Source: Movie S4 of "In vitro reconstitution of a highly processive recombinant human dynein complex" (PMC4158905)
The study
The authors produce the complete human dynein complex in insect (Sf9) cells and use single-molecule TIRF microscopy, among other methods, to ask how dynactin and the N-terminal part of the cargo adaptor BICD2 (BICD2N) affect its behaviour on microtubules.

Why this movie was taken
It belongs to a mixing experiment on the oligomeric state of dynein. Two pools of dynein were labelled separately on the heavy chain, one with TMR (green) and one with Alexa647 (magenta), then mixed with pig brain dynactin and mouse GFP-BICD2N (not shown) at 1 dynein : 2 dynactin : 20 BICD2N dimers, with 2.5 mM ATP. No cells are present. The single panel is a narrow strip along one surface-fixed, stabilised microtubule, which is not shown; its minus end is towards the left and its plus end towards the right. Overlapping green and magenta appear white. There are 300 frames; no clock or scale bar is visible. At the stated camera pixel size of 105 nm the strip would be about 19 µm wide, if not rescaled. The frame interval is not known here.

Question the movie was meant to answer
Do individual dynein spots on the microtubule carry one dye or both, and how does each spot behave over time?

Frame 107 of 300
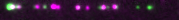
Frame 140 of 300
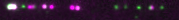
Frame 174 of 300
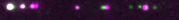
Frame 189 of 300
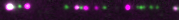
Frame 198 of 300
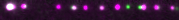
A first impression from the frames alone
Parked dyneins speed up in stages instead of switching abruptly to walking. Frames: the midway assembly moves only about 0.1 µm between 94 and 189. It shifts about 0.3 µm by 197, creeps at under 0.01 µm per frame to 265, then moves about 0.03 µm per frame to 285 and about 0.05 to 300. The last interval is less certain because an Alexa647 dynein merges with it. The bright Alexa647 dynein shows a similar ramp: about 0.02 µm per frame (154-163), 0.04 (163-171), 0.06 (171-174), then a lasting 0.12 after it clears its TMR neighbour. The notes recorded creep and walking but not this shared ramp. Knowledge: autoinhibited dynein must open and bind dynactin and adaptor to walk. Inference: braking motors or attachments within an assembly may be released one at a time, or more active motors may be recruited. Distances assume the strip was not rescaled.

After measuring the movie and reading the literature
Two parked dyneins start walking in fits
In two of the two parked dynein spots examined, departure was not one clean switch: each lurched about 0.3 µm, stopped again, and later walked away, and a test of whether passing dyneins cause the lurches did not support that cause.

Two tests limit the claim, so they come first. Movements of the midway spot were not larger while other dyneins passed than at other times (p = 0.48 over frames 90-292; 0.078 before take-off), and only 3 of its 9 encounters coincide with a displacement above 1 px. The one departure measured in Movie S3 was abrupt, and neither of two static S3 spots was carried by walkers. The cause of the staged start is therefore not established.

What is seen concerns two spots in one movie. Both were re-tracked with sub-pixel fits that separate neighbours. The movie lasts 70 s and is 18.9 µm wide.

The midway two-dye spot is nearly still until frame 189, then shifts about 0.27 µm within a few frames, equally in both dyes. It rests, slides, shifts about 0.27 µm again at 238-242 and stops until 256. The reported creep is an average of these. Its departure is a modest staged acceleration, about 16, 120 and 170 nm/s, better described by two breaks than one. The reported 0.05 µm per frame at the end is 0.038 after separating the merging neighbour.

The bright Alexa dynein lunges at 160-164, nearly stops at 164-169, moves at about 290 nm/s and then walks at about 550 nm/s. So 'not a single switch' holds for 2 of 2 spots; 'a shared ramp' holds for 0 of 2.

Some details suggest contact between dyneins. Walkers were at the midway spot at both shifts and at take-off (3 of 3 onsets, p = 0.045, chosen after looking). The bright dynein's TMR partner moved about 0.45 µm with it and was left behind as it reached full speed. Drag and braking remain possible, but the direct test did not support them.

Gain of labelled motors is not seen in the midway spot. The bright dynein brightens as it accelerates, but its signal is clipped and flickers, and no arriving spot is seen. Release of brakes one by one does not predict the returns to rest.

The simplest reading is the behaviour that the paper already reports: pauses and switches of speed within runs. Fig 4C plots this microtubule and the midway spot's whole path, while cropping out the other departure. The nearest later paper opened shows that complexes with two dyneins are faster, comparing populations and not one spot over time. What remains new is a detailed description of two staged starts, which needs more two-colour movies before any mechanism is named.

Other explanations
(1) Transient coupling to passing or adjacent dyneins, dragging and braking (about 33%). For: A's first shift as a TMR walker reaches it and stays about 15 frames; second as the bright Alexa spot passes; B's TMR partner moves from about 149.9 to 145.5 px (0.45 µm) and B reaches full speed as it clears it. Against: of 9 merged encounters of A, only 3 have a displacement above 1 px (-2.59, -3.59, -1.71) and 6 have 0.09-0.54 px; displacement tests p = 0.48 and 0.078. S3 static spots are not carried (0 of 2); a static spot in Fig S3B is crossed by walkers without visible shift. B's partner starts drifting before B lunges.
(2) Recruitment of active motors (about 10%; B only). For: B's fitted Alexa amplitude, median 342 (164-169), 531 (170-174), 670 (175-186), rises with speed. Against: clipped at 255, so extrapolated; B flickers earlier; no arriving Alexa spot. No gain in A.
(3) Stepwise release of brakes in one assembly, the first reader's idea (about 8%). For: A's 16-120-170 nm/s with unchanged dye. Against: both spots return to rest after lurches; no component loss detected.
(4) Merging or drift artefact (about 4% for the main shifts). For: explains the reported 0.05 and wobble at 221-228. Against: both dyes shift alike and the shift persists; fixed edge still.

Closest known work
Nearest opened: PMC4158905 (source): pauses and switches of constant velocity within dynein-dynactin-BICD2N runs. Left as new: only the frame-by-frame description of two parked spots that lurch, rest and then leave.
PMC6056235 (passages opened): two-dynein complexes faster (dual-colour 0.63 µm/s; single-colour 0.40 and 0.74 µm/s); about 46% of BicD2N complexes hold two dyneins. Population comparison, no within-spot start-up in the passages read.
PMC10798859 (passages opened): stationary dynein binding, and runs alternating with pauses, in cells; different system.
PMC10632352 (passages opened): Lis1/Nde1 raise run frequency and speed; no within-run ramp in the passages read.
Abstracts only: PMC10662051 (dynein-kinesin mechanical interplay), PMC5473941 and PMC10497415 (autoinhibition).

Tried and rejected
Neighbour contact as the leading cause: demoted after the circular-shift test. 'Every crossing drags a parked dynein': rejected, 6 of 9 encounters of A and 0 of 2 S3 static spots. Recruitment of labelled motors for A: rejected. One shared smooth ramp: rejected by plateaus. Single-spot tracking lost A at crossings; an automatic linker gave a bad two-dye offset (SD 1.42 px) and its A results were discarded. One script failed on syntax. Quiet-period null for a check: mean -0.34, SD 0.51, minimum -1.45 px, with overlapping windows. Not possible here: labelled dynactin or BICD2N, unclipped intensity, more two-colour movies.

